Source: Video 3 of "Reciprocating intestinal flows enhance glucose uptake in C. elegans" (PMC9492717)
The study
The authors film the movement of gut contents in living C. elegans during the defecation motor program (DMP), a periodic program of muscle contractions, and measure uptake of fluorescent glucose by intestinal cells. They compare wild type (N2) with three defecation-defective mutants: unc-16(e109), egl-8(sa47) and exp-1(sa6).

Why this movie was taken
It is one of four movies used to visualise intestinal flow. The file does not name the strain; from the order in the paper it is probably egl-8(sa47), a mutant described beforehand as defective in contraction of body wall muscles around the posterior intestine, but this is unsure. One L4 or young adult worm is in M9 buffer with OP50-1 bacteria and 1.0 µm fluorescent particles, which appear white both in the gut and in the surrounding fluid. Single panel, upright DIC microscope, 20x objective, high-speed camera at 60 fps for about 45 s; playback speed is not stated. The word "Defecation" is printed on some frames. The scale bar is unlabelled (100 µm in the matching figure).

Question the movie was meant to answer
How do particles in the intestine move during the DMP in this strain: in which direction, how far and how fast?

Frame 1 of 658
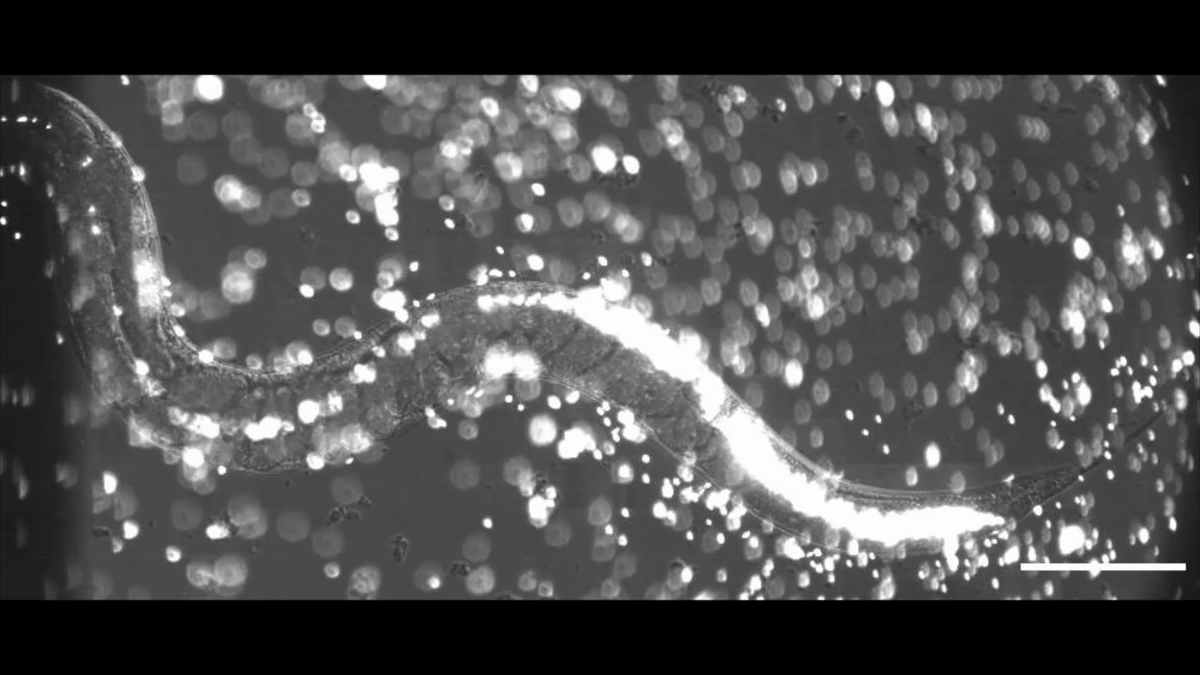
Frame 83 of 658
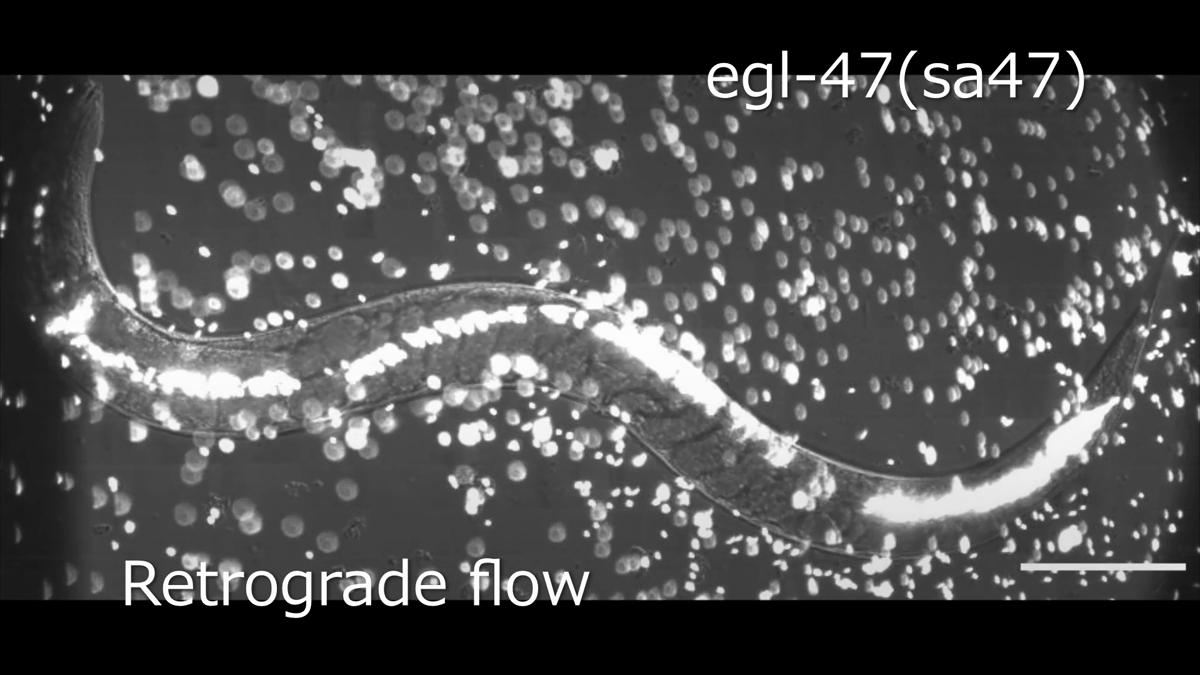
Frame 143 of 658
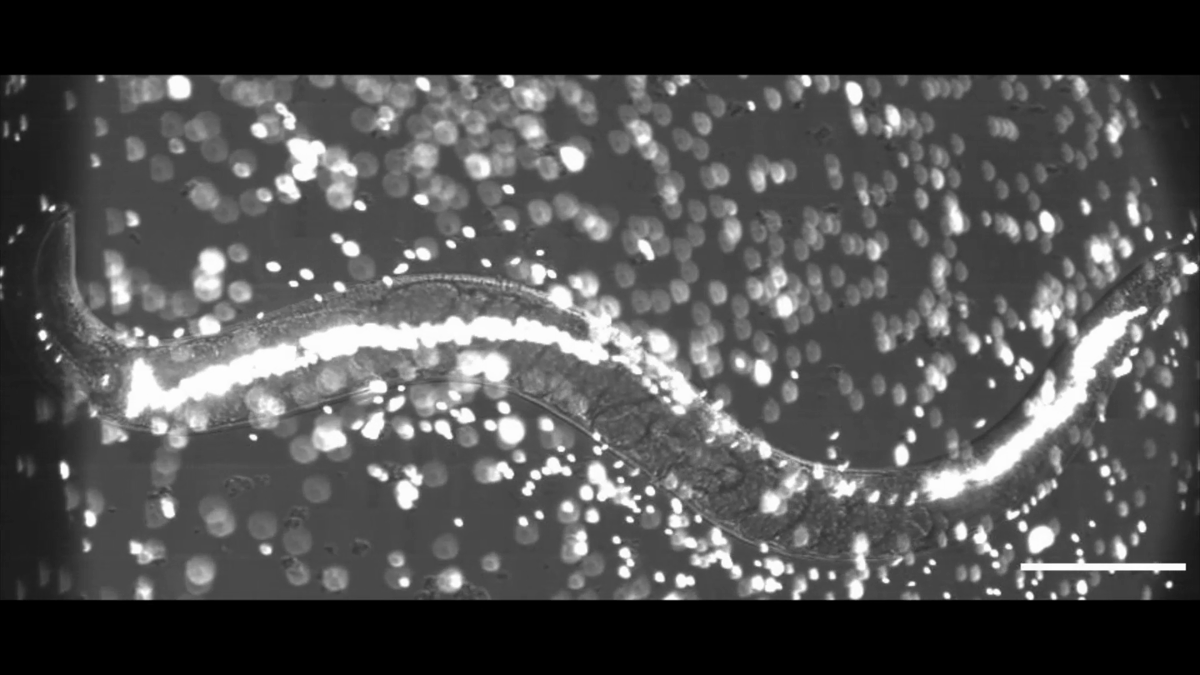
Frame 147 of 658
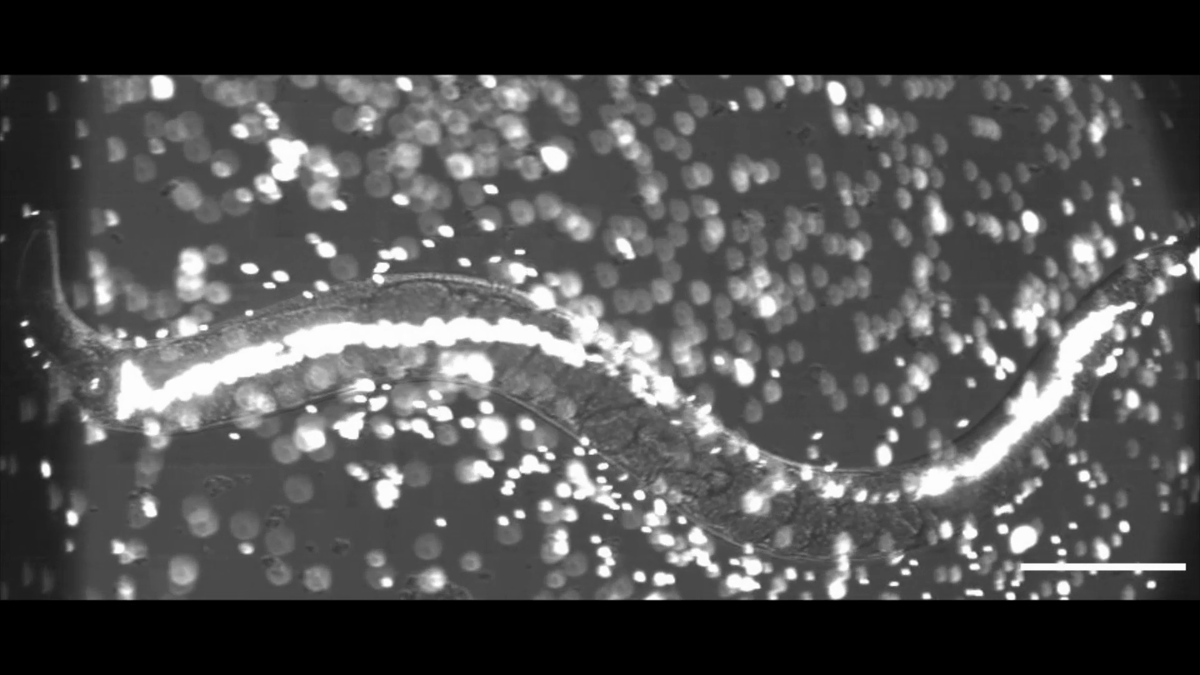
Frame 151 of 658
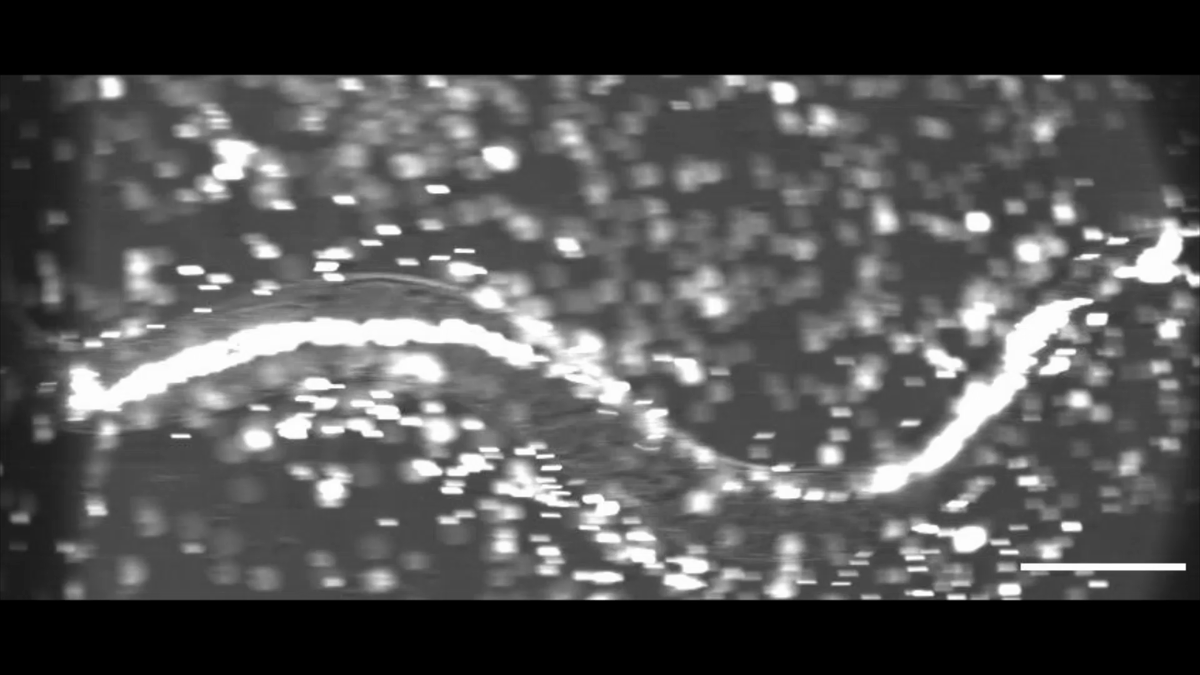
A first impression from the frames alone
A long headward surge without visible posterior body shortening. Seen: after about ten still frames, particles stream from the packed rear gut to its front, up to roughly 300 µm if the bar is 100 µm, while the mid-body gonad and the plug tip slide back by about the same distance. Known: posterior body wall contraction normally provides the forward squeeze, and this strain (probably egl-8) is defective in it. Inference: a squeeze too weak to shorten the body, intestinal tone, or bending during backing may be enough to move contents. The measured tolerance (about 10 µm) would miss a small contraction.

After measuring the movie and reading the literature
Gut surges headward while rear body barely shortens
In one surge of one worm said to have a defective rear-body squeeze, packed gut contents rushed at least 140 µm headward while the worm backed up and its rear body shortened only about 2-3 %, less than the 6-14 % eventually reached in three other worms but no clear difference from two of them over the first 0.8 s.

What is missing comes first. This is one surge in one worm. No second egl-8 cycle, no muscle or calcium signal and no backing bout outside defecation was measured, so the cause of the flow is untested.

The surge itself is real. The packed gut front is still until about frame 9, then advances at least 140 µm relative to neighbouring tissue in about half a second, and loose particles reach the pharyngeal end. The worm starts backing at about the same frame: gonad, plug tip and tail tissue slide tailward by about 52-63 µm. The first reader was right that gonad and tip move nearly together, but that slide is much shorter than the flow.

Straightening the worm and tracking tissue gives a rear-body shortening of 2-3 %, only two to three times the midline error. Similar measurements find a contraction in 3 of 3 other movies: finally 14 % in exp-1, 6-9 % in unc-16 and about 7 % in N2, read by hand. Time matters, however. Over the first 0.8 s N2 had shortened only about 2.3 %, unc-16 1.6-4 % and exp-1 about 4 %. At that stage egl-8 does not stand out from N2 or unc-16. The contrast that remains is that egl-8 went no further, and that N2 had shortened about 5.7 % for a similar flow distance.

The plainest account is a weak or brief residual squeeze on an over-full rear gut (inference). The paper calls egl-8 flow slow and weak, not absent, and plots it from near zero to about 345 µm. Backing is a tempting rival, since PMC4657007, opened, reports that egl-8(sa47) worms back up in cycles with no detectable contraction. But here backing continued at least as fast in frames 61-89 while the rear plug moved with the tissue (by eye), so backing alone did not keep the flow going. Radial recoil is hinted at by the thinning plug, though saturation, focus and an almost unchanged body width weaken it. Contraction before frame 1 is unlikely but not excluded, as the film starts just before the flow.

The source paper reports and plots the flow; in Figure 4, the supplementary text and the passages read I found no body length or backing. Figures 1, 2, 3 and 5 were not opened. What is left as new is small: flow, backing and rear length measured together in one egl-8 worm. Many cycles scored for all three, with evoked backing, would decide.

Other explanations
1. Backing or bending moves the contents (about 0.15). For: sliding and flow start within a few frames of each other; egl-8(sa47) backs up in cycles without detectable pBoc. Against: backing goes on at least as fast after the surge (gonad +70 px in frames 61-89, against about +55 in frames 9-37), yet the rear plug's front edge then moves with the tissue, from about 0 at frame 75 to about +25-30 px at frame 91 by eye, tissue about +35. So backing alone was not enough in that stretch.
2. Radial squeeze by gut recoil at constant length (about 0.15). For: plug thickness nearly halves. Against: saturation and focus changes; body width changes only about 60 to 57 px by eye.
3. Already contracted before frame 1 (about 0.1). Against: gonad-to-tip length at frames 73-89 is within about 1.5 % of frame 1. The film starts only about 10 frames before flow.
4. Drift, splice or focus artefact: rejected here; frame differences are smooth to about frame 135.
5. Wrong strain: caption says egl-47, paper egl-8; sa47 is an egl-8 allele, so a caption slip is likely. Genotype not testable.

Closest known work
PMC4657007 (opened): egl-8(n488) and egl-8(sa47) back up during defecation cycles with no detectable pBoc; N(sa47)=4 animals; body length fluctuates 4-6 % in DMP cycles. Same: allele, backing without visible rear contraction. Differs: gut contents were not imaged.
PMC9492717 (source, opened): same flow, averaged over worms; no body length found.
PMC9374441, PMC6952083, PMC9120479: search openings only, not opened.
Left as new: in 1 egl-8 worm, gut flow, backing and rear length measured together. The original egl-8 defecation screens were not reachable.

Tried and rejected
Claim that egl-8 shortens clearly less than all controls at any time: withdrawn, because over the first 0.8 s N2 and one unc-16 span overlap it. Backing as sufficient cause: weakened by frames 61-91. Plug tip as the only rear landmark: it is lumen content, so tail tissue was added. Tail tracking after frame 57: window drifts along the tail, not used. Front tracking after frame 37: leaves the window. Body width: too obscured by particles. N2 whole-gut polyline: uninformative. Comparison of frame 1 with frames 600-657: no shared gonad landmark. Later backing and forward crawling, and the anterograde phase, were not measured because the stage moves.

